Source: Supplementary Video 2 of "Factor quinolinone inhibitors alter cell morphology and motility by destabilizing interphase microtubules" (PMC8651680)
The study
The authors take FQI1, a small-molecule inhibitor of the transcription factor LSF (TFCP2) already known to affect dividing cancer cells, and test what it does to microtubules, cell shape and cell movement in interphase, using two telomerase-immortalised, non-cancer human cell lines: fetal hepatocytes (FH-B) and retinal pigment epithelial cells (RPE).

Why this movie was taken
It follows live FH-B cells from the moment of drug addition. Cells were stained with CellBrite Steady Membrane, a fluorescent membrane dye (shown in greyscale), then given 4 µM FQI1 by syringe and imaged immediately at 37 °C and 5% CO2. The companion Video 1 shows cells given the vehicle (0.01% DMSO) instead. Single panel, 20x objective, one frame every 30 s for 30 min (61 frames); timestamps are minutes:seconds. Scale bar 50 µm. The asterisk marks a cell that is also shown in a figure of the paper.

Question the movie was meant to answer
Does adding FQI1 change the shape or outline of FH-B cells over 30 min, and if so, how and when?

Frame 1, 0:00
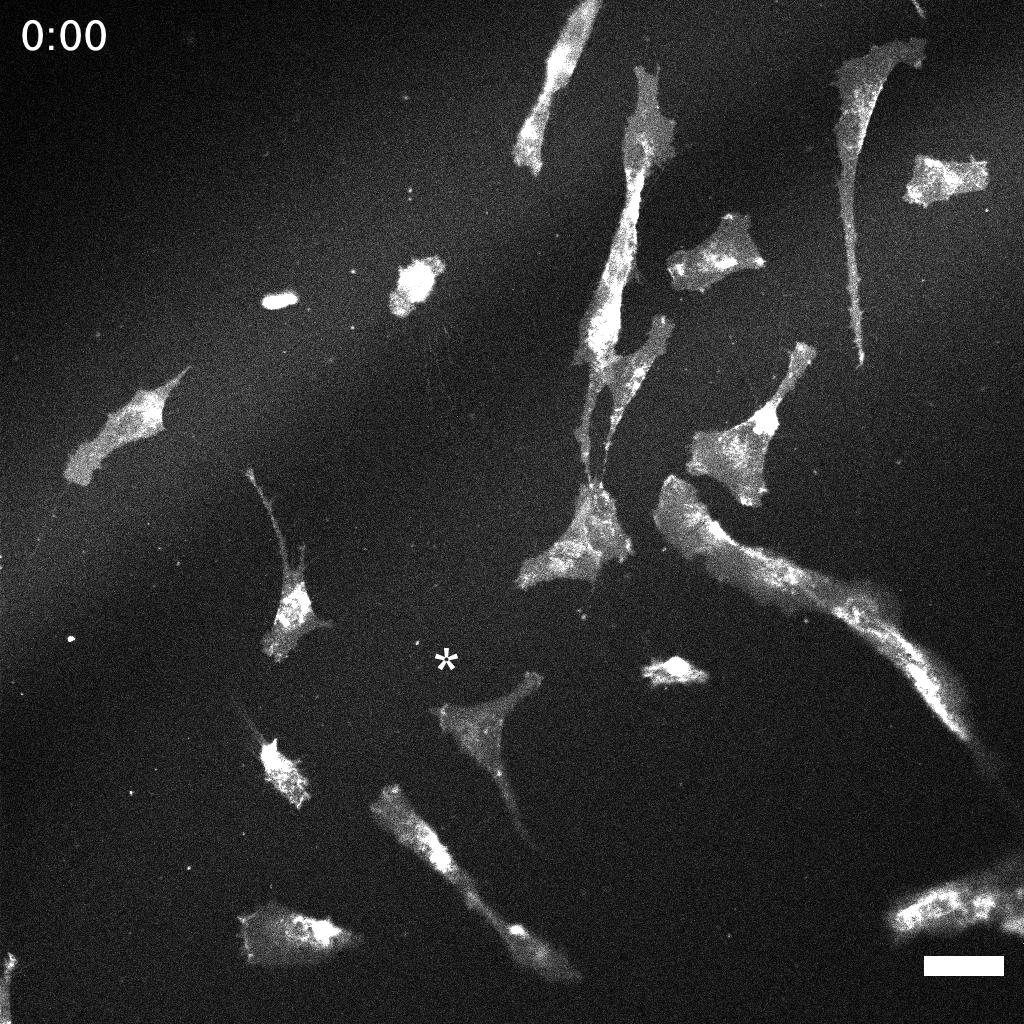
These are sparse, crawling FH-B fetal hepatocytes, and their outlines record a balance of forces. Actin pushes out flat lamellae, adhesions grip the substrate, actomyosin pulls inward, and microtubules support long processes and help maintain front-rear polarity. In other cell types, depolymerising microtubules releases the RhoA activator GEF-H1 and boosts contractility, so cell outline can report on microtubules that this dye does not show. FQI1 is known as an inhibitor of the transcription factor LSF. A shape change within minutes would be hard to explain by altered transcription alone, and would suggest a more direct effect on the cytoskeleton.

At drug addition, most cells are spread and polarised. Many are spindle-shaped or triangular, with thin, dim lamellae at their ends and brighter membrane around the cell body, probably where the cell is thicker and rich in internal membranes. The asterisked cell has two broad arms and one slender tail, which is probably trailing. Near the centre, several cells touch through narrow processes. A few cells are already compact and intensely stained; FQI1 has had no time to act, so their shape is part of the baseline and should not be counted as a response.

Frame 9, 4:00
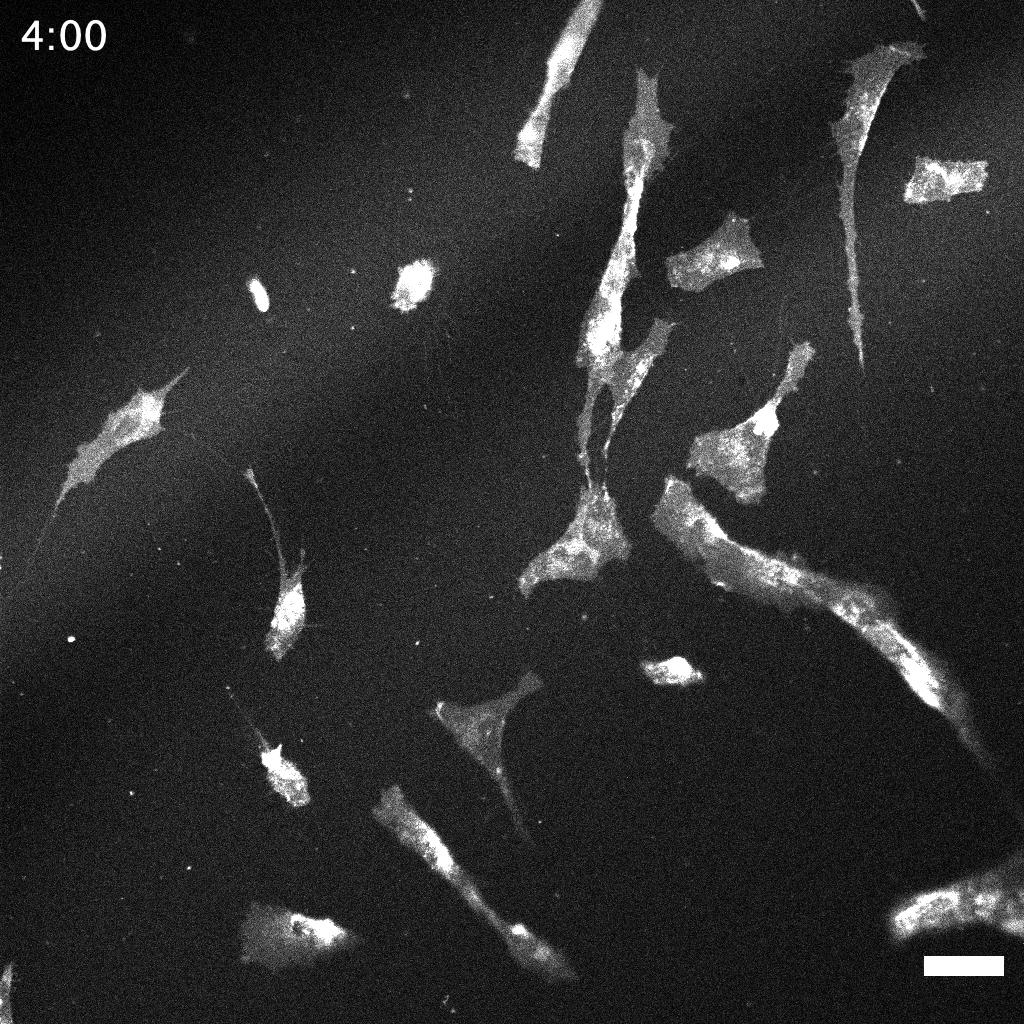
Contraction is only just beginning to outweigh protrusion at the edges of a few FH-B cells, and the population as a whole has barely changed: the area covered by membrane is level until about 3:00 and only about 3% down at 4:00. The long-tailed cell on the left pulls in the broad margins around its body and loses about 15% of its area, while the compact cell farther up starts to draw in its flanking lamellae.

The spindle-shaped cell at the far left changes shape without contracting. Its blunt, broad end narrows to a point and extends along a fine strand that was already there at drug addition, so its area does not fall. This is remodelling of an end on an existing attachment, not a retraction.

The long tails persist, as do the narrow cell contacts, and the asterisked cell keeps its three-armed shape and its area. The response is therefore weak and uneven so far, with some flat edges yielding before any process collapses. Early microtubule loss raising RhoA-driven contractility would fit, but ordinary protrusion-retraction cycles could produce changes this small, and the vehicle-treated cells of the companion movie also move their edges by similar amounts in their first four minutes. At this point the shapes alone do not yet show a drug effect.

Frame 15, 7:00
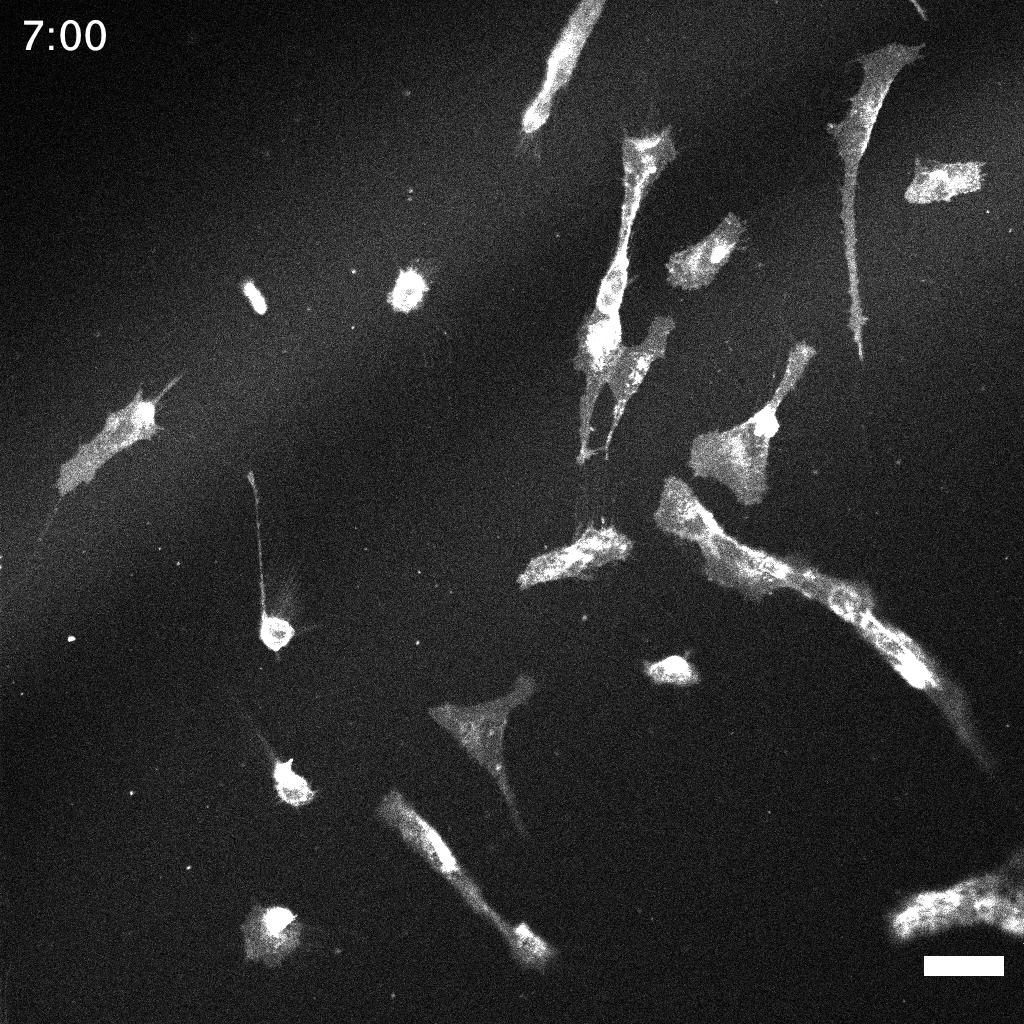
Contraction now draws in whole FH-B cell bodies, beyond the earlier loss of flat margins, and the area covered by membrane is down by about 14% at 7:00. Between about 5:00 and 6:00 the long-tailed cell on the left collapses into a small ball, leaving a fan of retraction fibres where adhesions still hold, while its curved tail straightens as if pulled taut. The spread cell at the lower left loses its wide lamella over the same minutes, about 40% of its area since 4:00.

In the central group, one descending process snaps free of the triangular pair below between 5:00 and 5:30. That pair, two cells pressed together along a visible membrane line, then draws in its shared apex and becomes a compact bar. The second contact parts too, with only fine parallel strands across the gap. The long cell above loses nearly 40 µm of its far end between 6:30 and 7:00, a jump that suggests sudden adhesion release and recoil under stored tension.

Raised actomyosin tension, perhaps following microtubule loss, fits this pattern, and broad weakening of adhesion alone would less readily explain the taut tail. Timing varies between cells: the asterisked cell keeps its three arms and the slender cell at the upper right changes little. Neither microtubules nor myosin activity is visible here.

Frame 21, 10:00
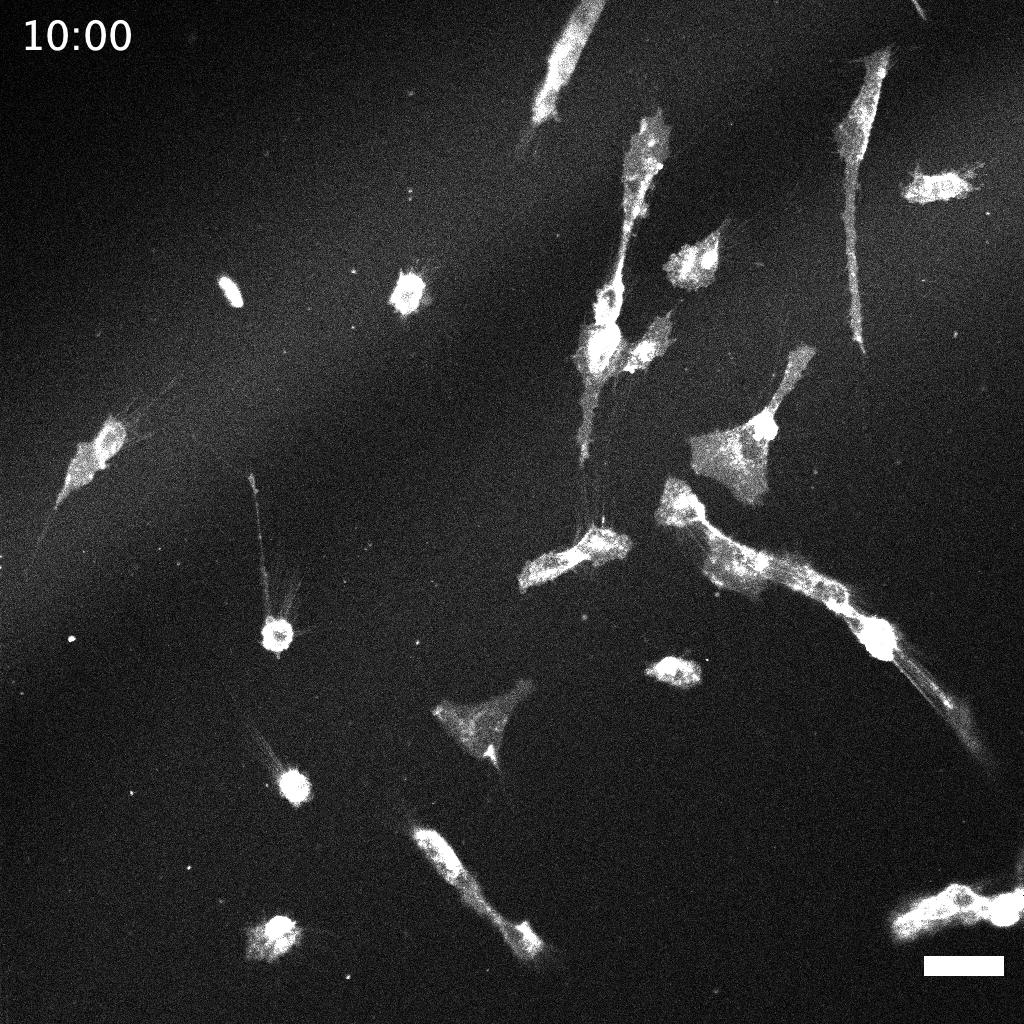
The contraction now reaches processes that had held out, including the asterisked cell. Its slender tail stays extended through 9:30 and then collapses by 10:00, losing about 40 µm and leaving a bright stub, probably piled-up membrane. So abrupt a loss suggests its anchorage failed under stored tension; microtubule loss could also have weakened the tail from within.

In the chain of cells on the right, the outermost body balls up mainly between 7:30 and 8:30 while its far end stays attached, joined by straight, taut strands. That supports pulling against surviving adhesions over general detachment. The lower process of the smaller central cell also draws in, one end of the lower spindle creeps inward by about 20 µm, and the slender upper-right cell loses its broad end but keeps its long tail.

The response is still uneven: the broad cell just above the chain barely changes, and the upper end of the long central cell advances by about 10 µm, so protrusion is not abolished everywhere. By 10:00 the area covered by membrane has fallen by about a quarter, whereas in the vehicle movie it is still within about 1% of its start. That points to FQI1 and not to drug-addition handling as such, although each condition is a single field.

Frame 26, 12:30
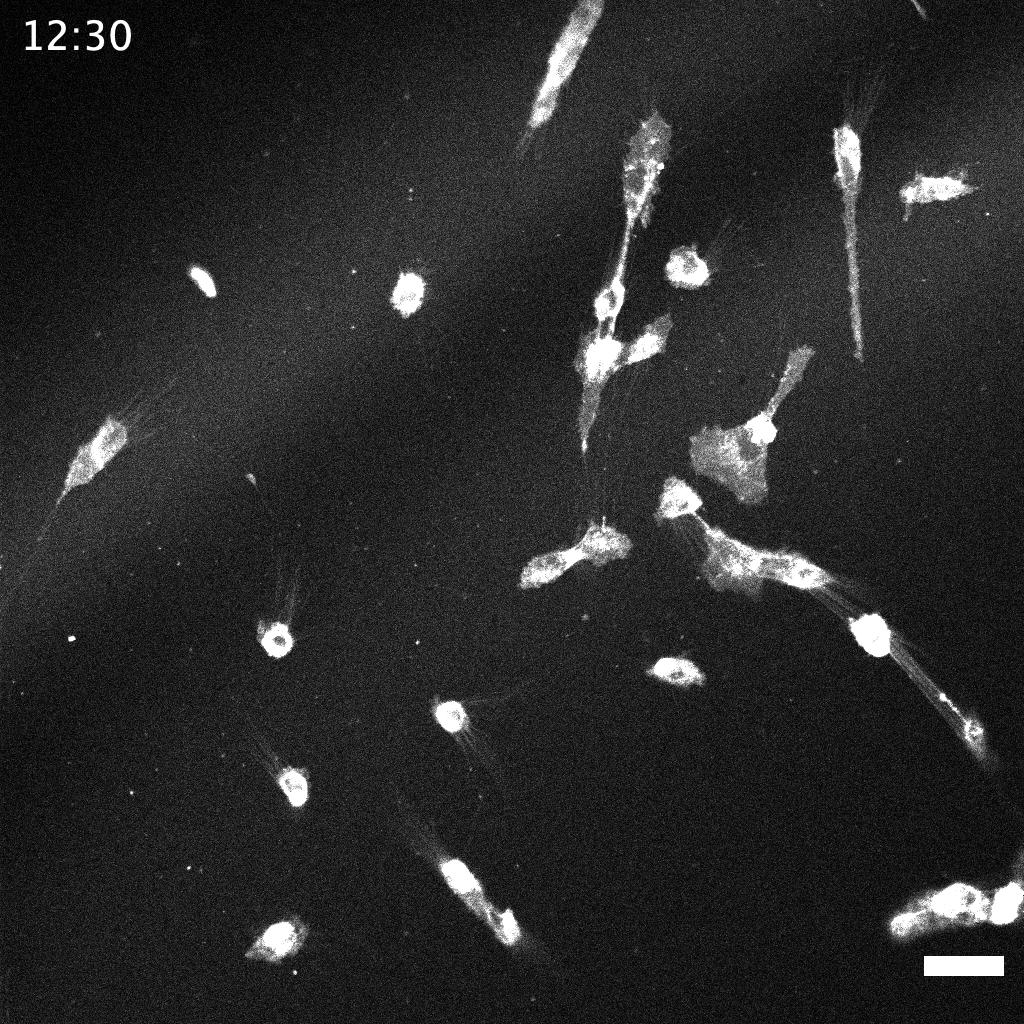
The asterisked FH-B cell completes its rounding, and its sequence suggests tension shifting onto ever fewer adhesions. It absorbs its tail stub by 10:30, narrows slowly between its two remaining arms, starts pulling in the longer arm by 12:00 and is a compact ball by 12:30, covering about a third of its starting area. It ends near its shorter arm, probably its last firm anchorage, with retraction fibres along the lost tail and arm.

Other cells yield too. The rounded cell's taut tail on the left gives way between 10:30 and 11:00, leaving a membrane remnant at its old tip, so the strand probably broke before that adhesion did; a slender process sprouts from the cell's flank in the same minute. The slender upper-right cell withdraws its upper end almost 50 µm but keeps its tail, and the lower spindle creeps shorter from its upper end by about 25 µm. In the chain, a gap spanned by straight strands opens between 11:00 and 11:30, and the flat far end beyond the rounded outer body begins condensing into a compact knot at its tip, either a small separate cell or a pinched-off cell end.

Mitotic rounding is unlikely, since so many cells contract within minutes. Excess contractility still fits, but the broad cell above the chain hardly changes, so sensitivity or adhesion strength probably differs between cells.

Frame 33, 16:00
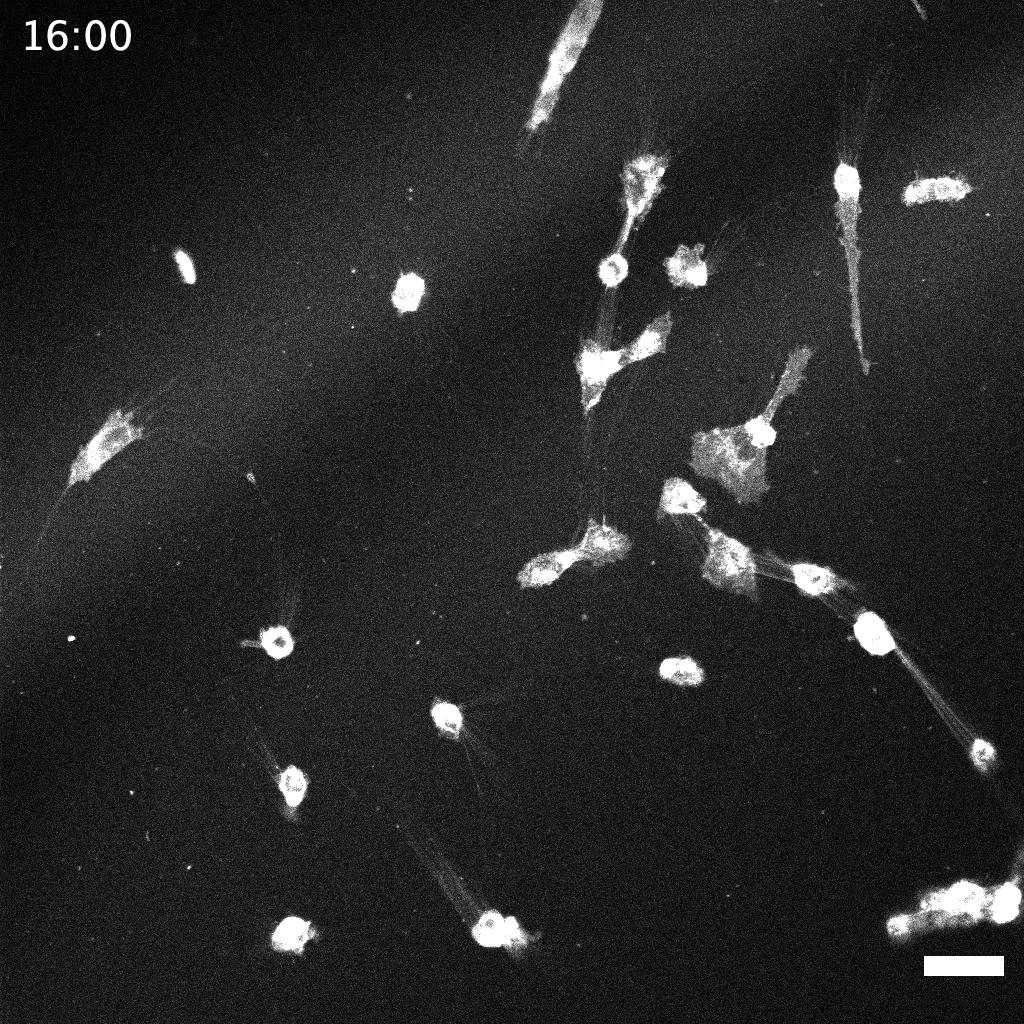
Contraction continues toward the anchorages that still hold. In the lower spindle, the upper body creeps about 20 µm up to 15:00, then slips almost as far again within the next minute, mostly before 15:30, and packs against the lower end, leaving long fibres. The slow creep followed by a jump suggests adhesions peeling one by one and then failing together. In the chain, neighbours part between 13:30 and 15:00, but taut strands bridge them. The flat far end finishes condensing into a compact knot drawn out toward its tip, while the rounded outer body it is strung to stays in place, so tension still seems balanced between surviving adhesions.

The long central cells yield too. The small middle body rounds and parts from the cell below, leaving parallel strands. The upper end, which advanced earlier, withdraws about 20 µm after 15:00 and leaves a fan of fibres.

Some rounded cells become lobed, and the one on the left again extends a short, flexible process. Bleb-like surfaces would fit high cortical pressure, though membrane dye cannot prove it. The far-left cell extends ragged points from its upper end and the broad cell stays flat, so edge protrusion is not uniformly lost. The asterisked cell stays round, with no sign of respreading.

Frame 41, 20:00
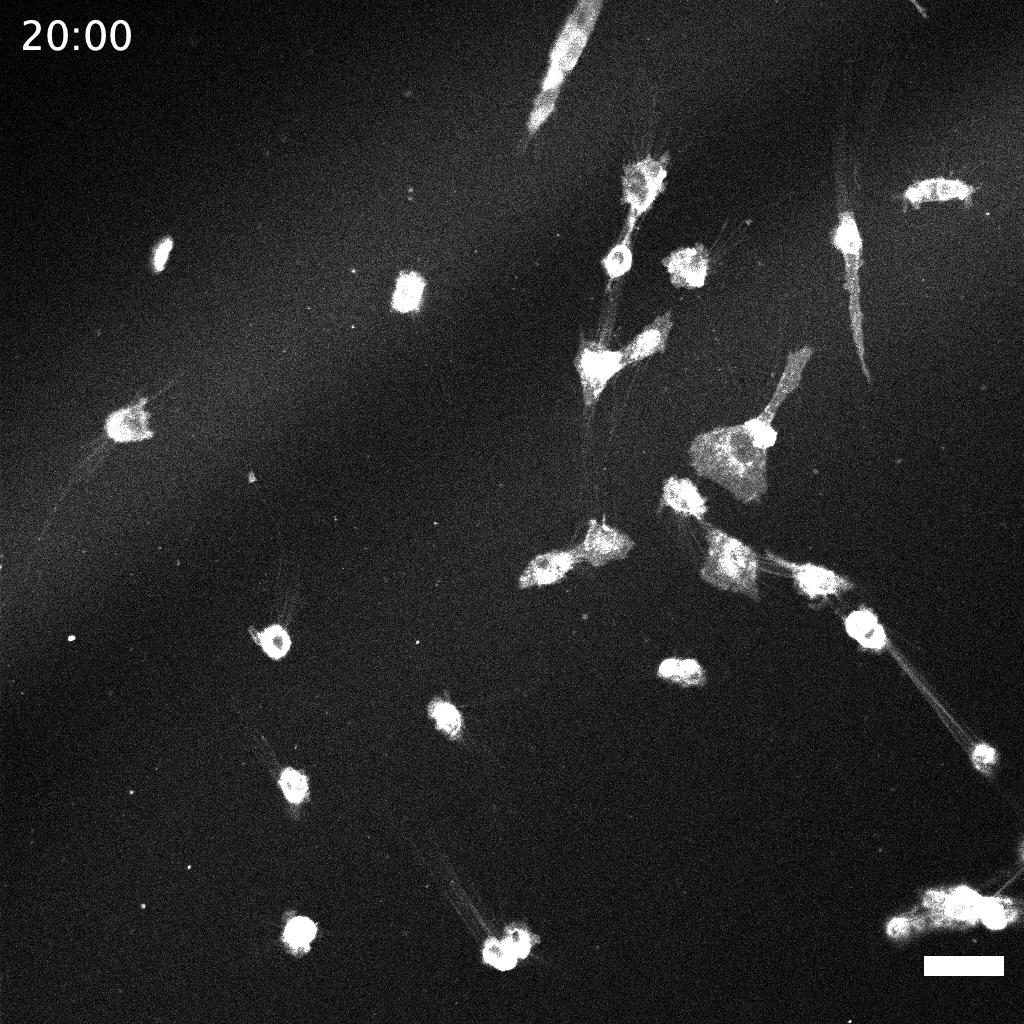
Contraction is slowing as a population response: the area covered by membrane falls only from about 64% to 61% of its starting value in these four minutes, and the remaining large changes come from late responders. The far-left cell draws its lower end up by nearly 40 µm, mostly by 19:30, and becomes compact beside the ragged upper end noted earlier, leaving long retraction fibres behind. The slender upper-right cell slides its body about 30 µm toward its still-anchored tail tip, slowly and then with a jump after 19:30. Both fit tension acting against unequal adhesions.

The lower spindle resolves into two rounded bodies, each with a darker, probably nuclear, centre, so it may have been two cells rather than one. Lobes on rounded cells keep changing, so their cortex remains active. In the chain, one inner cell lengthens slightly, from about 36 to 45 µm, and the rounded outer body puts out a brief stubby projection around 18:30, so some edges can still extend. The asterisked cell stays round while its fibres fade.

The central group otherwise holds, and the broad cell even smooths its edge without losing area. That resistance argues against uniform toxicity or detachment, but does not identify FQI1's target.

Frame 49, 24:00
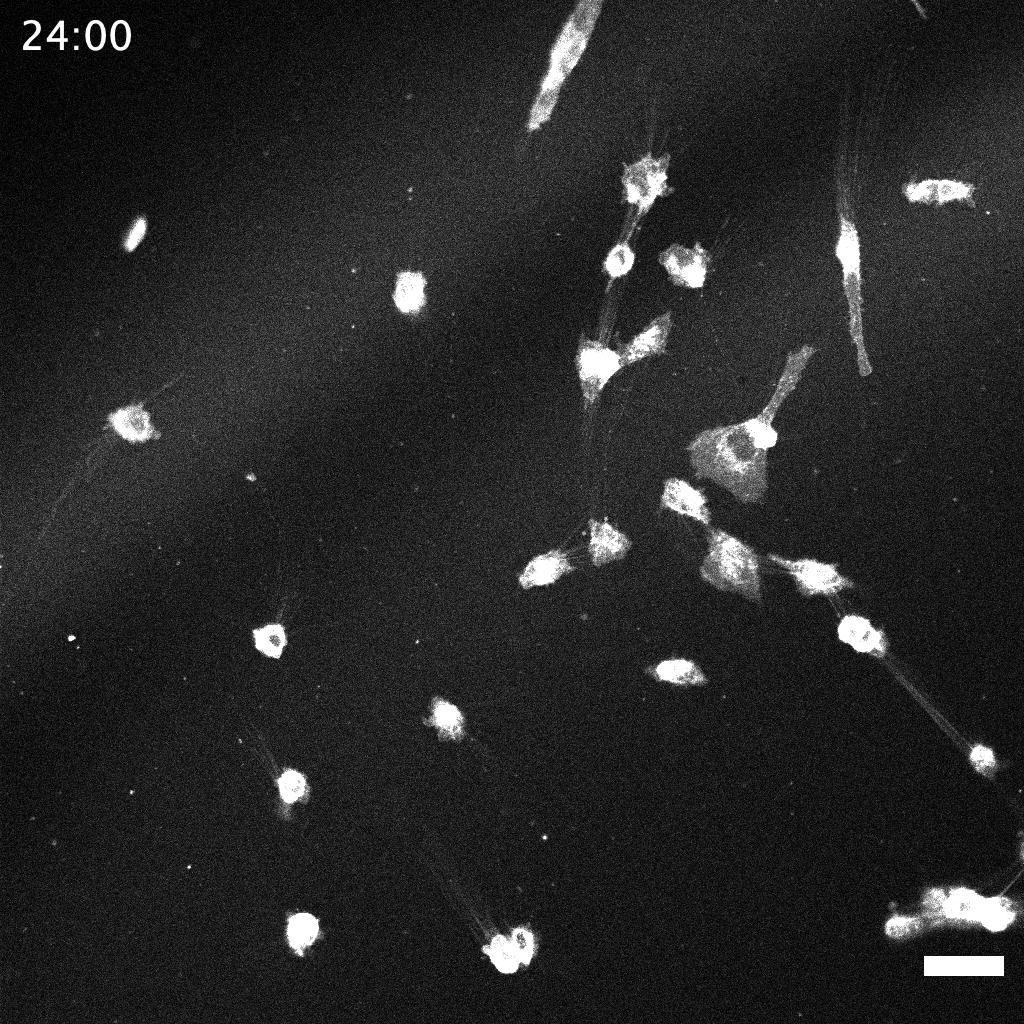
The FH-B cells have largely settled into a contracted state, and the remaining movement is mostly small adjustments against the last attachments. The two lower bodies of the central group draw apart, their membrane bridge thinning to fine strands, so tension is still pulling neighbours toward separate anchorages. The slender upper-right cell slips only about 10 µm farther toward its tail, which becomes thicker and blunt-tipped, as if cell contents are moving into it; this is slow shortening rather than another sudden release.

Two bodies in the chain push out slender, blunt, bending projections between about 20:30 and 21:30, and these are gone by 23:00. The club-shaped process on the rounded left-hand cell shrinks after 22:30 and is gone by 24:00. Projections that come and go within minutes show an active cortex, not the start of respreading; they could be elongated blebs or short-lived membrane tubes. No rounded cell regains long arms.

The small, smooth cell at upper left moves about 20 µm steadily without visible protrusions or fibres, as it has since the early minutes, so it is probably drifting loosely rather than crawling. The broad cell still holds its area.

